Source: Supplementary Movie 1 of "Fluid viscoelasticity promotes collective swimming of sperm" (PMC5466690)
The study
The authors let bull (Bos taurus) sperm swim into a microfluidic chamber filled with standard medium, a viscous Newtonian fluid (3% PVP) or a viscoelastic fluid (long-chain polyacrylamide), and compare how the sperm move and how they are oriented relative to one another.

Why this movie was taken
It is the standard medium condition (TALP, low viscosity, no added polymer), used as the control. Unlabelled live sperm near a flat PDMS surface are filmed by phase contrast with a 10X objective at 38.5 °C, in a chamber 120 µm deep designed to avoid unwanted fluid flow. Single panel, no fluorescence. The paddle-shaped head is about 10 µm long, 5 µm wide and 1 µm thick; its broad face looks black and its narrow side bright. The single flagellum is 50–60 µm long. There are 200 frames with no printed clock or scale bar; the paper gives 17.8–19.55 or 180–190 frames per second, and which applies here is not stated.

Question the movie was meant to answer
How do sperm swim in standard medium, and how do their directions and positions relate to those of their neighbours?

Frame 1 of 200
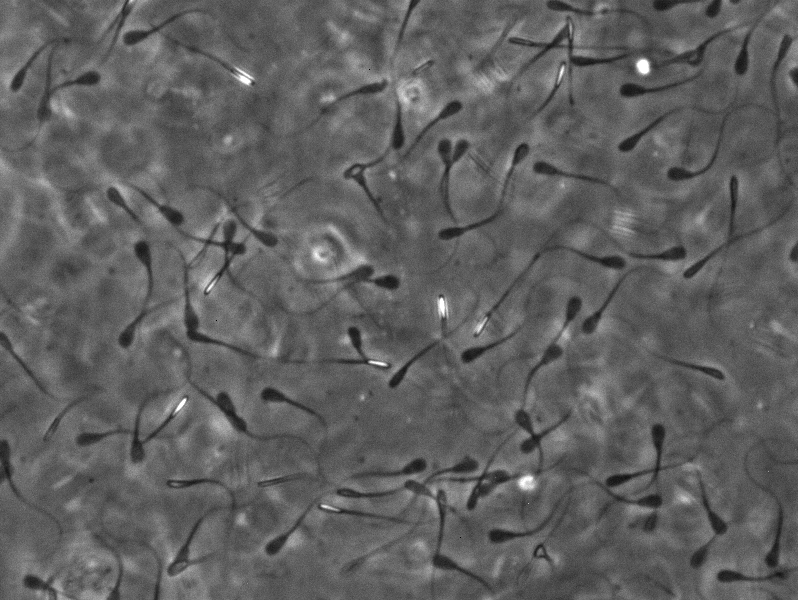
Each bull sperm is a self-propelled cell: a flat head carries the condensed paternal genome, and a single flagellum drives it. Inside the flagellum, dynein motors slide the axoneme's microtubule doublets against one another, and coordinated regulation of that sliding normally sends bends from the neck toward the tip. At this scale viscosity swamps inertia, so a cell advances only while its flagellum works on the fluid. Sperm are known to gather near walls, which probably helps keep many in this focal plane. The control asks whether neighbours align or group when the fluid is thin and has no added polymer to give it elastic memory.

At the start the population is crowded but disordered: heads point in all directions, and neighbours often cross at steep angles. Most cells lie with the broad, dark head face toward the viewer, while a minority present the bright narrow edge, as expected if sperm roll about their long axis, though one frame cannot show rolling. Many flagella are curved, consistent with bending waves. One pair has its heads side by side and its tails converging; this could be a brief crossing, adhesion or real pairing. A few outlines look sharply bent or looped; abnormal tails could do this, but so could overlapping cells. Which cells are motile remains open until later frames.

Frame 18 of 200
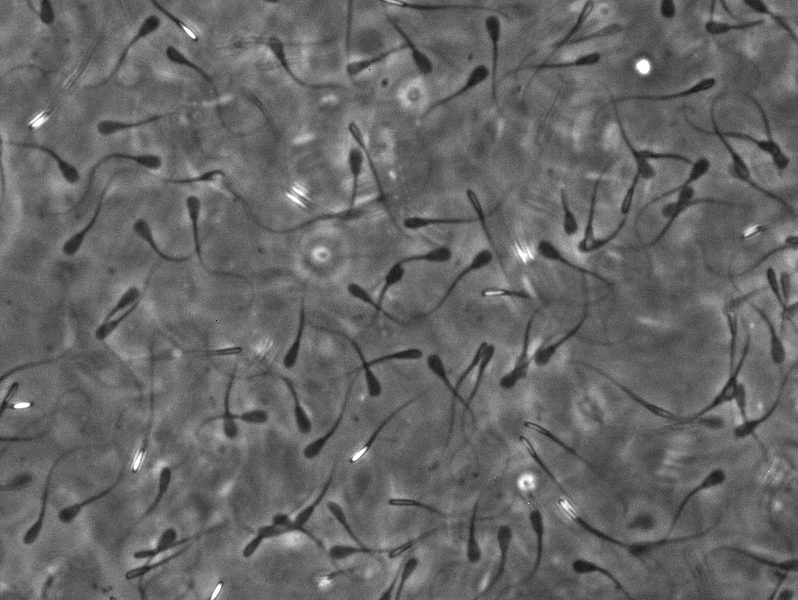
Nearly the whole population is motile: by now almost every sperm has left its starting place, while rounded particles among them stay put. That rules out bulk flow as the main cause, so flagellar thrust is moving the cells. One traceable sperm advances about two to three head lengths in some 11 frames. That is roughly 40–50 µm/s at the slower recording rate but over 400 µm/s at the faster one, so the slower rate is more plausible and this interval lasted about 0.9 s. One exception lies left of centre: its head stays within about one head length throughout while its tail swings, so it is probably beating with its head held at the surface.

The side-by-side pair separates within a few frames, favouring a passing encounter over lasting adhesion. New close pairs and crossings form elsewhere, but headings remain mixed, so crowding alone has not aligned neighbours. Different cells now show the bright narrow edge, consistent with rolling, though I cannot follow one cell through a full turn. The looped outlines at the start resolve within a frame or two into separate sperm with ordinary tails, so they came from overlap.

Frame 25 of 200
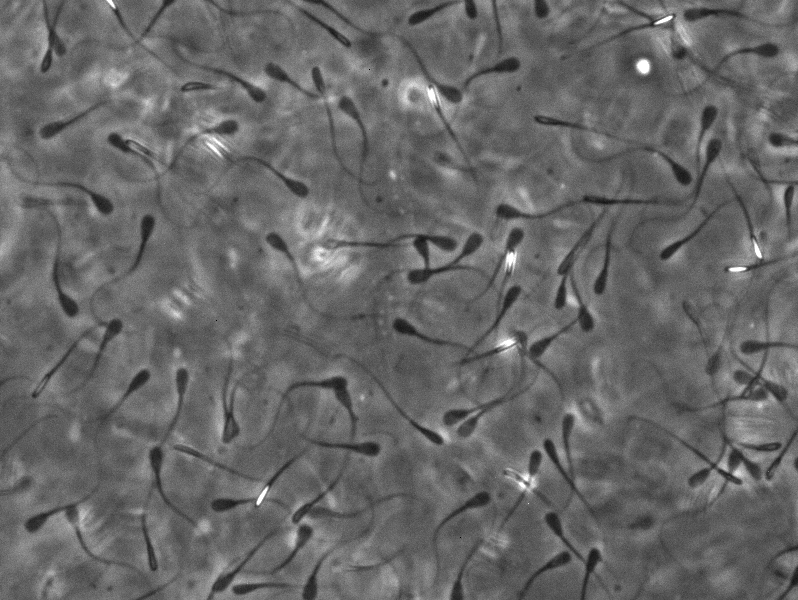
Individual sperm are now making steady forward progress. One traceable cell keeps its heading and advances about four head lengths, roughly 40 µm, in seven frames. At the slower recording rate that is about 100 µm/s, faster than the cell measured earlier, so motility probably varies between cells. Its head swings slightly from frame to frame, as expected when the tail's lateral push is balanced by head yaw. In other work, bull flagella beat at rates near this sampling rate, so I cannot follow the bends themselves.

Two sperm that began side by side travel the same way, but one pulls ahead by a few head lengths. The follower appears to go from broad face to narrow edge and back, the best evidence so far for rolling. A second pair probably stays nearly parallel throughout. Shared heading can therefore outlast a crossing, but unequal speeds can break it up, and most neighbours still point in unrelated directions.

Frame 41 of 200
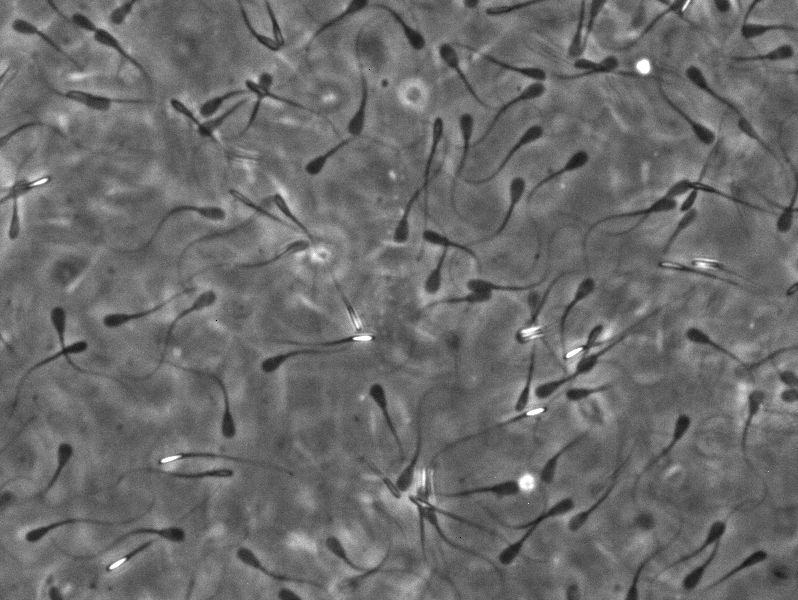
The sperm still swim independently, and shared headings arise only in small, loose groups. Near the crowded middle of the field, several cells point the same way early in the interval; later, cells at varied angles mix among them, though some common direction remains. I cannot tell whether the same cells stay together. Elsewhere, two neighbours hold similar headings, but one advances about two head lengths in five frames and the other little more than one. At the slower recording rate that is probably about 75 versus 45 µm/s, so differences in flagellar thrust could pull such pairs apart.

Two other sperm pass head-to-tail in opposite directions with their tails overlapping, then draw apart without visibly turning. Any hydrodynamic or contact interaction was therefore too brief or weak to align them. One appears to change from broad face to bright edge while advancing, supporting rolling. By the end, a knot of heads points several ways, suggesting crossing traffic, although brief sticking remains possible.

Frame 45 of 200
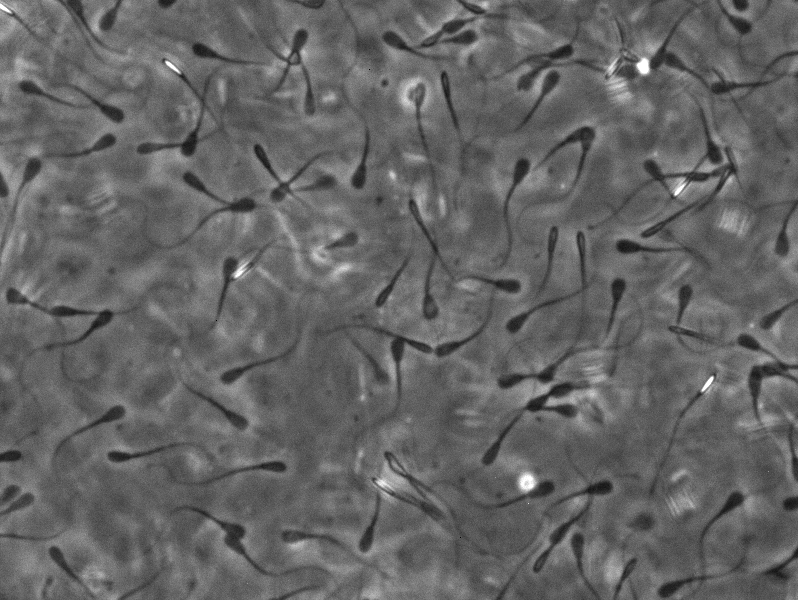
A sperm moving through the middle of the field now gives the clearest sign of rolling. As it advances about two head lengths in four frames, its head alternates between broad face and narrow edge, from broad at the start to broad again at the end. Continuous rolling would give about one turn in 0.2 s at the slower recording rate, within the four to six turns per second implied by average head-spin rates in free-swimming bull sperm (PMC6199306), although rocking or faster, undersampled rolling would look similar. The head also swings sideways, consistent with a three-dimensional tail beat that both thrusts and twists the cell.

The knot of heads is loosening: one sperm probably leaves in the opposite direction, while two remain nearly parallel with overlapping tails. This favours crossing traffic over a firmly stuck clump, but the pair could be held by contact or flow for longer.

Near the top, one upward swimmer passes close beside a rounded particle while another swims straight across it, its head overlying the particle at frames 44–45 without moving it. That cell probably swims at a different depth, so sperm that cross in the image need not touch. Nearby, a group with similar headings becomes mixed, so local alignment is short-lived here.

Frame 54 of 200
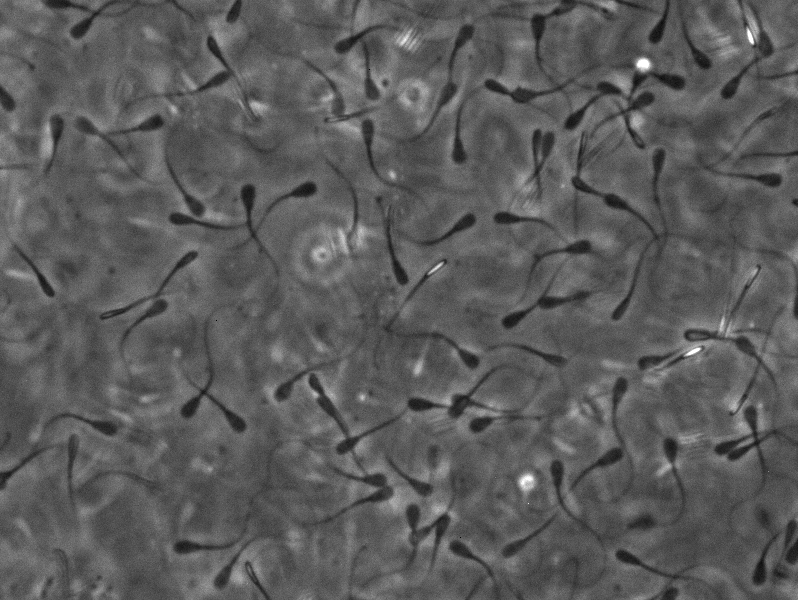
Not every sperm turns its motility into progress. One in the right half of the field keeps its head in nearly the same spot, broad face toward the viewer, through all nine frames while its tail changes curvature. Its flagellum is probably still working with the head stuck to the surface; a weak beat or passive bending of the tail by passing cells could look similar. The tail-swinging sperm left of centre also remains in place, so at least two cells beat without travelling.

Just above the first, a free sperm curves gently past, covering three to four head lengths, about 70 µm/s at the slower recording rate. Its head stays broad in every frame and its path bends counterclockwise. It may roll unseen between frames, but in other work non-rolling bull sperm swim in circles (PMC8387022), and bull sperm very close to a surface can slither without rotating the head even at low viscosity (PMC4667638).

A slower sperm advances little more than one head length and probably gets caught up by a neighbour; they briefly lie parallel, then tilt across each other. Meanwhile, a knot near the right edge stays in place while its arrangement changes, so partial sticking is plausible there, although exchange of passing cells is not excluded.

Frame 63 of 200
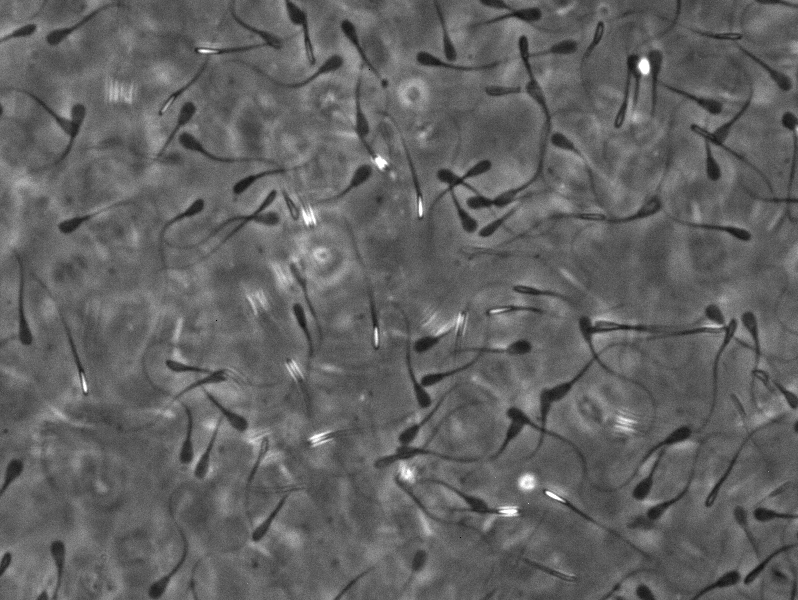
The sperm can share a heading for longer than a passing encounter, but only in small, loose sets. In the middle of the field, two sperm swim the same way, one leading the other by about three head lengths. The leader covers about five and a half head lengths in nine frames, roughly 115 µm/s at the slower recording rate, and the follower nearly matches it, so their spacing barely changes. Equal speeds may be enough to preserve it, without attraction.

The follower supplies stronger evidence of rolling: its head shows the bright edge at frame 56, broad faces next, the edge again at 60, broad at 61 and the edge at 63 while it advances. Edge to edge in three to four frames would mean half a turn in roughly 0.15–0.2 s, although rocking or undersampled faster rolling could look similar.

Beside them, a closer pair probably swims the opposite way throughout, its gap widening slightly. These opposing streams pass without either visibly turning, so any hydrodynamic coupling at this distance is too weak to impose a common direction.

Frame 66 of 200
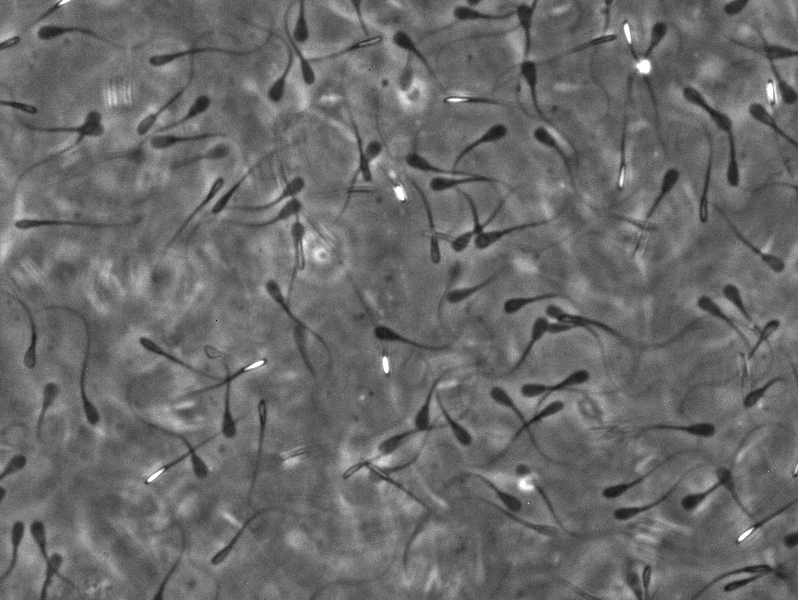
Close crossings are giving two outcomes, so contact can steer a sperm here without reliably doing so. In the middle of the field, a downward-swimming sperm meets one crossing almost at right angles. Its head tilts while the two overlap, then swings back, and both leave on roughly their original headings. Flagellar thrust probably carried them past each other before any torque could reorient them lastingly, and swimming at slightly different depths would weaken the interaction further.

Just below, another sperm crosses its neighbour's tail and turns by about 50° over three frames. The neighbour holds its course, so the angle between them narrows from roughly 90° to 50°. Contact, close-range flow or a spontaneous asymmetric beat could explain the turn; one example cannot separate them. The turning cell shows its narrow edge once, then its broad face again, consistent with rolling.

Near the upper edge, two sperm swim past a rounded particle side by side. Their shared heading again outlasts an obstacle, but does not prove attraction.

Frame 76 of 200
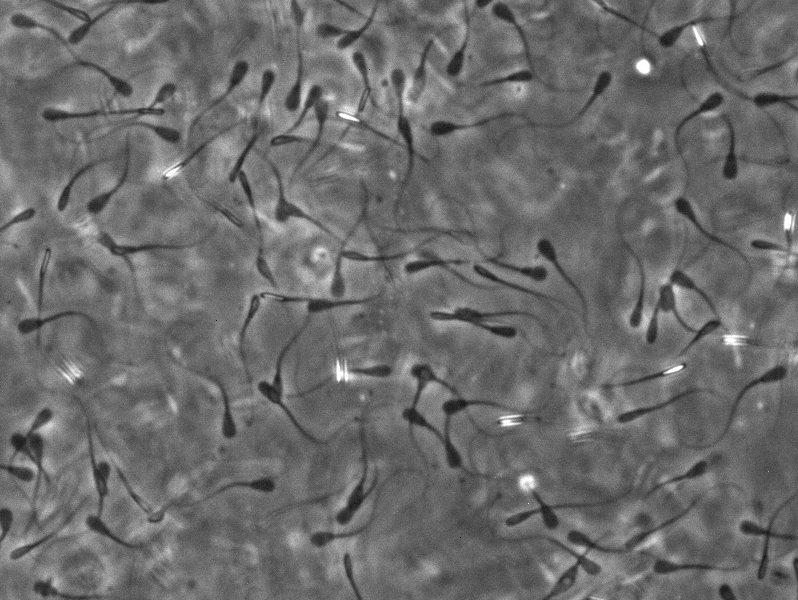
The sperm keep dispersing and crossing rather than building a lasting group. Near the upper left, several heads converge into a knot by frame 71, then spread onto different headings within two or three frames, so adhesion, if any, was too weak to hold them against flagellar thrust.

A traceable sperm in the middle of the field holds its general heading for ten frames and covers five to six head lengths, about 100 µm/s at the slower recording rate. It crosses another cell near frame 74 without an obvious turn. Another sperm advances about three head lengths from frame 71 to 76 while its head goes from broad face to edge, back to broad and then to narrow again, adding support for rolling.

By the end, several central sperm lie along a similar axis, but with heads facing opposite ways. Opposing streams or brief steering by contact could produce this; shared orientation here does not mean shared travel.

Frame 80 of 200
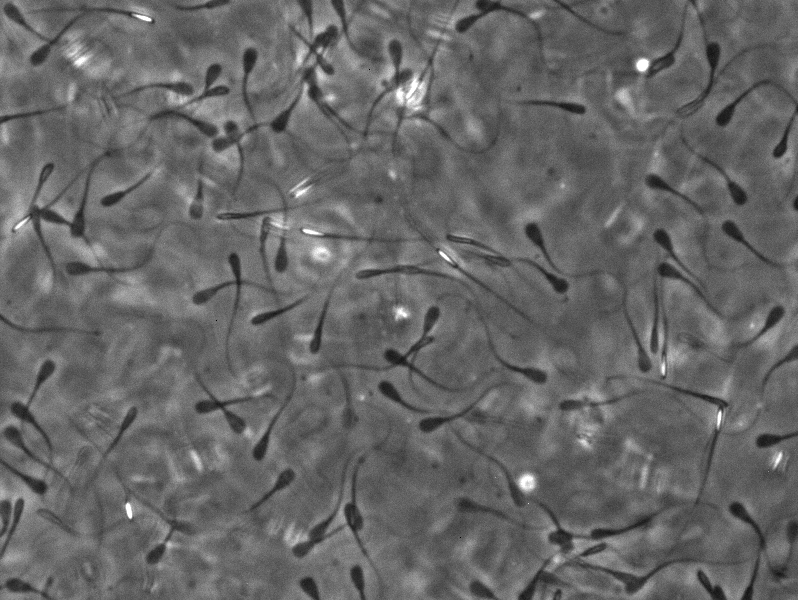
Sperm still pass within a head length of one another without being captured or turned. Near the middle of the field, one swimming down the image and one swimming up it pass almost antiparallel from frame 78 to 80, and both keep their headings. Their contact probably lasts only about 0.1 s at the slower recording rate, too short for flow or touch to rotate either lastingly. The downward swimmer goes from broad face to narrow edge and back in two frames, matching the half turn in about 0.1 s estimated earlier.

A nearby sperm shows the same sequence while covering two to three head lengths in four frames, probably just over 100 µm/s. A slower cell farther right advances only about one head length, so thrust still varies widely between neighbours.

Toward the right, two or three sperm appear to travel downward nearly parallel, with heads bunching at frame 79 and spreading by 80. Meanwhile, several heads converge in the upper left on mixed headings, so crowding gathers cells there without aligning them.

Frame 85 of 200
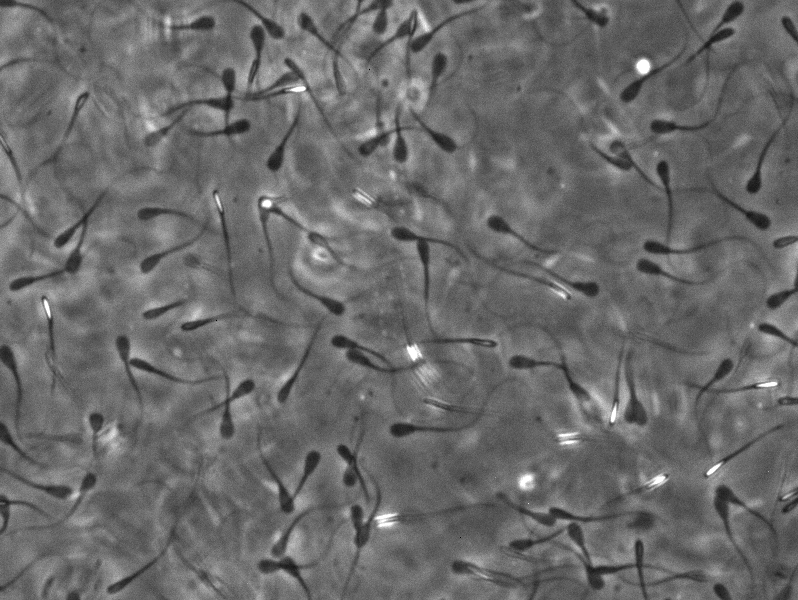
Motility is turning into very different progress among sperm a few tens of micrometres apart. Left of centre, one cell swims steadily upward for about three head lengths in five frames, just over 100 µm/s at the slower recording rate. Its head goes from broad to narrowing to a bright edge, consistent with rolling. Nearby, another swims downward for only about two head lengths and stays broad-faced in every sampled frame, so, as at frame 54, it either rolls unseen or glides flat.

A third sperm, beside the rounded particle, covers about three head lengths while its head swings between downward and obliquely rightward. Yaw from the tail beat probably explains much of this.

Just left of that particle, a nearly stalled sperm moves about one head length while its tail changes curvature, so it is probably beating against partial surface adhesion or producing weak thrust. A leftward swimmer appears to reach its head by frame 83, and they still overlap at 85. Transient contact or crossing at different depths are both possible; lasting capture is not shown.

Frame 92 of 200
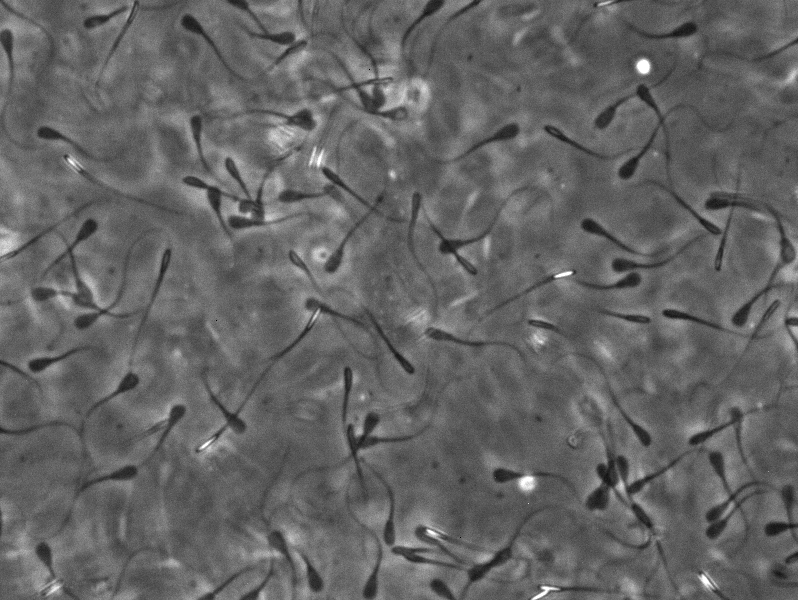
A shared heading survives an oncoming encounter here, but unequal speeds loosen the pair. Near the middle of the field, two sperm starting about one head length apart both swim up and to the left. The leader covers roughly four head lengths in seven frames and the follower about three, probably 110 versus 80 µm/s at the slower recording rate, so their heads end about two lengths apart. The leader's head goes from broad to bright edge and back before narrowing again, consistent with rolling. The follower looks broad in the sampled frames, so cells sharing a heading need not roll in step. A sperm swimming the opposite way passes close to both around frame 87, and none turns lastingly.

Near the lower edge, two or three sperm probably stay nearly parallel with overlapping tails while advancing slowly leftward. Contact or close-range flow could hold them, but so could similar thrust. In the lower right, a tight knot on mixed headings has gathered by frame 92, again crowding without alignment.

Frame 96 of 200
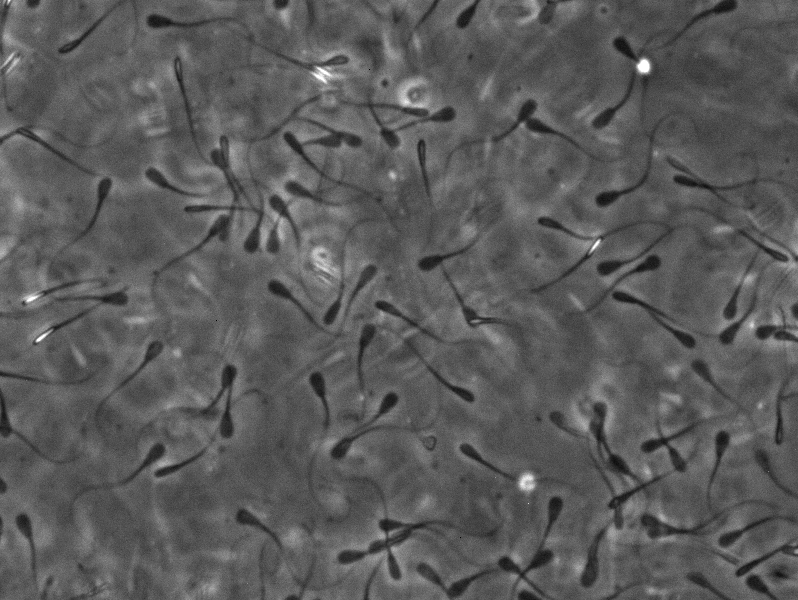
Unequal swimming speeds can bring sperm together as well as pull them apart. In the crowded upper-left part of the field, two upward swimmers start nearly two head lengths apart. The rear cell advances about 1.7 head lengths in four frames and the front one less than one, so by frame 96 their heads are almost side by side and their tails overlap. Simple catching up explains this without attraction. A third sperm swims steadily downward through the same crowd, so that crowd is at least partly traffic.

Near the middle, two sperm whose heads overlap at frame 92 separate on diverging courses. The rightward cell covers a little under three head lengths, probably near 130 µm/s at the slower recording rate. Its heading dips toward horizontal, then turns upward again, which could be yaw or brief steering by contact. Its head shows a bright edge, then its dark face, then the edge again, consistent with rolling.

The lower-right knot loosens by frame 96, arguing against firm adhesion of the whole group.

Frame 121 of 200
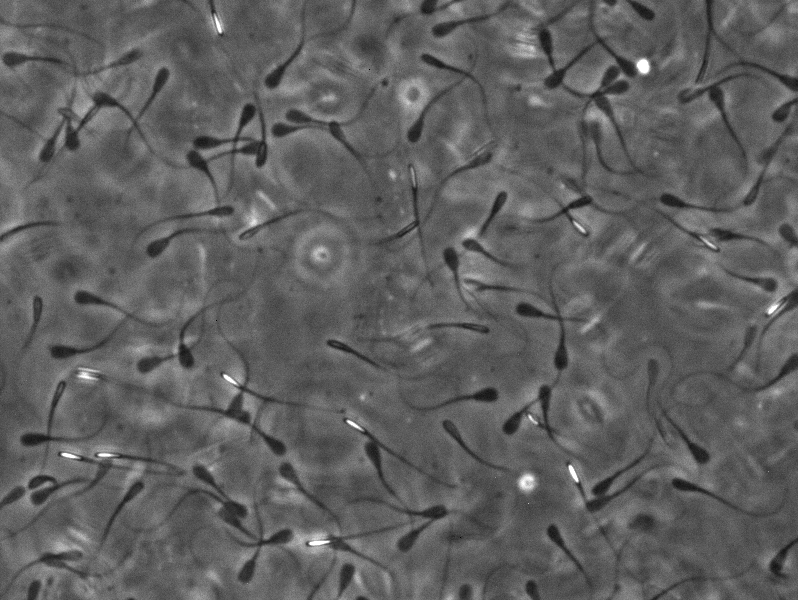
The sperm keep mixing: small shared-heading sets form, but no population-wide alignment develops. The crowd in the upper-left part of the field thins largely within about eight frames, and by frame 121 other knots have formed nearer the left and upper-right edges. The rounded particles hold their places, so self-propulsion, not flow, drives this turnover.

Right of centre, two sperm swim leftward together from frame 96 to 104. The rear one covers about five and a half head lengths and the front one about four and a half, roughly 130 versus 105 µm/s at the slower recording rate. Their gap shrinks from about four to a little under three head lengths, which unequal thrust explains without attraction. From frame 100 to 104 the rear head goes edge, broad, edge, broad, edge. That fits half a turn in about 0.1 s, though faster, undersampled rolling would look the same.

At frame 121 several edge-on heads in the lower left point leftward, two of them in line. This may be local alignment, but coincident roll phases could be chance, and opposing headings remain nearby.

